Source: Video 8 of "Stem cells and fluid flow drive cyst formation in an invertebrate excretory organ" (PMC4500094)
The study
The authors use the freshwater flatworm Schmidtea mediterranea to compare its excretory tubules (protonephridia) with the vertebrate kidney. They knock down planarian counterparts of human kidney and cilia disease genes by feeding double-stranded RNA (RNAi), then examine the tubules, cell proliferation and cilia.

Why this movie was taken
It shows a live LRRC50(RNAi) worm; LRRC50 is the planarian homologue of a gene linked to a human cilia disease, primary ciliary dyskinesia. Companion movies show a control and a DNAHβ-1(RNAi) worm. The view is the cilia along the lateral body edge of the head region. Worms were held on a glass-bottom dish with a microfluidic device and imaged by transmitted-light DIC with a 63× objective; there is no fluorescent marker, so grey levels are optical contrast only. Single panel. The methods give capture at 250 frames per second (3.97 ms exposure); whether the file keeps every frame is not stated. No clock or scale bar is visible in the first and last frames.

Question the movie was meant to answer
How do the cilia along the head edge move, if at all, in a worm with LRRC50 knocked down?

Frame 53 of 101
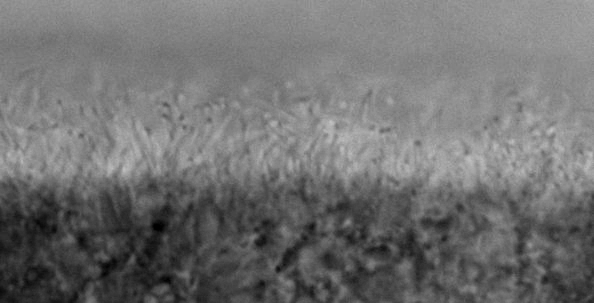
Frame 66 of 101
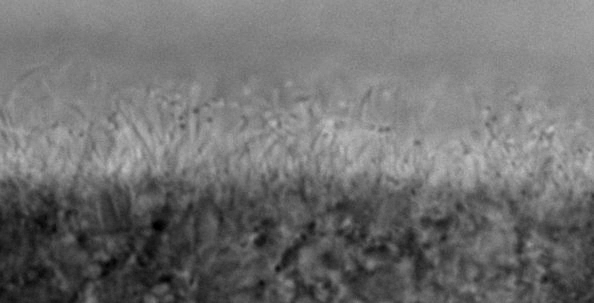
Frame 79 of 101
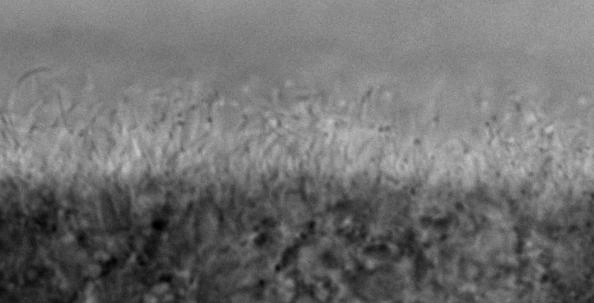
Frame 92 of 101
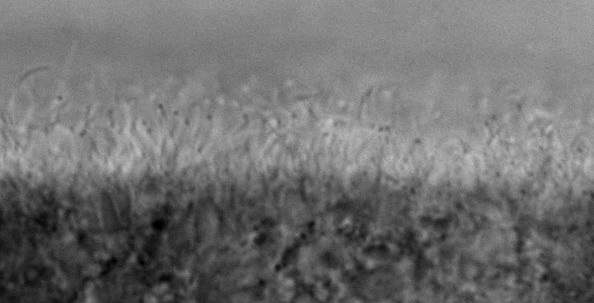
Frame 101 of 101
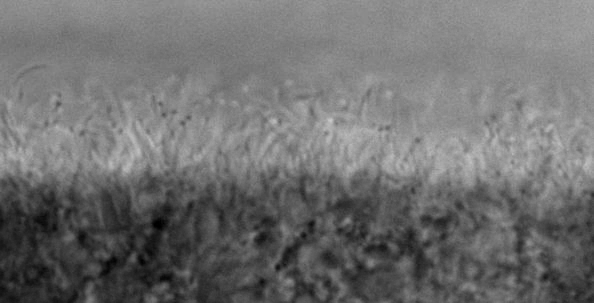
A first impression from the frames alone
A near-end tip rises with a decelerating, relaxation-like time course and almost no sideways travel. In the close-ups a dark tip moves outward from the body quickly between frames 81 and 86, then by smaller steps to about frame 95. Its position along the margin barely changes, and by frames 98-101 one or two spots lie there with no clear further rise. Each later step is roughly half to equal the one before, which looks more like an overdamped return to rest than a power stroke. A slender upright shaft appears at almost the same place near frame 79 and is not evident at 81, so a fast displacement may have come first. Inference: a motor-poor axoneme may be recoiling elastically after a push or a brief bend. If so, the movie contains a natural mechanical test of ciliary stiffness. The notes recorded the rise but did not treat its shape as a way to separate active from passive motion. Tilt through focus, or a different cilium at each time, remains possible.

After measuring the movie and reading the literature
One slowing ciliary tip, cause undecided
In a worm with the cilia gene LRRC50 knocked down, one ciliary tip really does move outward and slow down, but the film cannot tell a limp cilium springing back from a weak beat or from a shaft swinging out of the image plane.

The question is whether one ciliary tip near the left end of the fringe springs back passively in an LRRC50(RNAi) worm. The film cannot decide it.

What is seen: one dark tip travels 29 px outward between frames 82 and 95 while the body moves under a pixel. Constant speed fits badly; a single exponential with a time constant of 5.7 frames fits much better, but a two-speed line fits about as well. The tip nearly stalls at 86-88 and then quickens, moves 7 px sideways during its fast part, overlaps a neighbour, and is joined by a second shaft end from 96. The darker spot then heads inward. So the deceleration is confirmed, while the smooth relaxation, the negligible sideways travel and the clean endpoint are not.

What failed: I first leaned on residual beating near 5 Hz. A noise control shows the same spectral peak after detrending, whereas the control worm's 28 Hz beat stands about four times above its noise. Outward rises recur at the same site no more often than chance, 4 of 25 in this movie and 63 of 169 in DNAHβ-1(RNAi). A fast inward half is not shown here either. Comparing shapes does not help: the survey tracker lost the fast start of this very event, so its low rate of decelerating rises cannot be used against recoil.

What survives: slow tip motion is biased outward in the two knockdown movies, one worm each: 27 to 3 tracks here and 205 to 20 in DNAHβ-1(RNAi), reversing when frames are reversed. Block matching agrees at 2-4 px per frame, 248 to 90 and 2239 to 504, with a weaker 346 to 270 in control. The source paper already plots mostly outward vectors for both knockdowns in Figure 7H and reports reduced velocity in 7I. Figure 7 supplements 1 and 2 add no tip motion.

Irregular residual motor activity, partly out of plane, is a mild favourite at about 45%; passive recoil and projection are each about 20%. These are judgements. Slow recovery strokes and differing tip heights are known in tracheal cilia. Only the single-tip time course is new. Deciding between causes needs recoil of deflected, motor-blocked cilia and depth-resolved tracking, neither of which this movie contains.

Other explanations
1. Passive elastic recoil after a push or brief bend: about 20%. For: a rapid apparent drop at 79-81, then a decelerating course; exponential beats constant speed; tau about 23 ms at the stated rate is not implausible (inference, no stiffness measured). The general outward-slow bias would also fit recoil. Against: re-acceleration at 89-91, 7 px sideways in the fast part, no clean endpoint. The needed test, recoil of motor-blocked cilia, cannot be run here.
2. Projection of a shaft swinging up towards the image plane at steady angular speed: about 20%. For: end-on dark dot at 82-84, then a bright shaft lengthening below it. No depth data, so untested.
3. Neighbour contact or local flow carrying the tip: about 10%. For: overlap with another shaft at the stall. Contact is not resolved.
4. Different cilia in succession or focus tilt: about 5%. Against: a continuous spot from 82 to 95. A second shaft end is involved from 96.

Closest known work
PMC4500094 (opened): same movie, reduced motion and outward vectors; no tip time course.
PMC6197291 (opened), nearest tip-tracking paper: single mouse tracheal cilia with fast effective and slow recovery strokes and different tip heights. Same: uneven tip speed and height. Differs: isolated reactivated wild-type cilia, repeated cycles, 3D data.
PMC4799839 (opened): planarian basal bodies and coordinated beating; cites Rompolas 2010 on planarian outer-arm dynein, which I could not open.
PMC10966395 (opened by search terms, no match; abstract): dynein-preassembly mutants in viscous media.
PMC5886296 and PMC7105448 (abstracts only): LRRC50/DNAAF1 in dynein assembly; passive mechanics of primary cilia.
Left as new: only the time course of one tip.

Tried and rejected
Withdrawn from my first draft: (1) a 5 Hz residual beat, which matches detrended noise; (2) the statement that the decelerating shape is rare and therefore argues against recoil. Median half-time progress was 0.42 (main, n 24), 0.47 (DNAHβ-1, n 167) and 0.41 (control, n 14), against 0.68-0.76 for synthetic exponentials. But the survey did contain this event, joined only from frame 85 and scored 0.57, not the 0.69 of its full trace. A 6.5 px link limit therefore loses fast starts and understates deceleration; the synthetic check tested the score, not the tracker. (3) That fast inward motion explains the outward bias: not shown in main; in DNAHβ-1 there is an inward excess at 7-11 (246 to 191) and 11-18 px (421 to 313), but large-step matches may be false and control also shows 421 to 341 inward at 11-18.
Also rejected: drift; tracker direction bias. An apparent roughly 25-frame recurrence in the kymograph was not confirmed. Track counts varied by method (23:1, 24:2, 27:3). No micrometre speeds: the file is rescaled, with no scale bar.

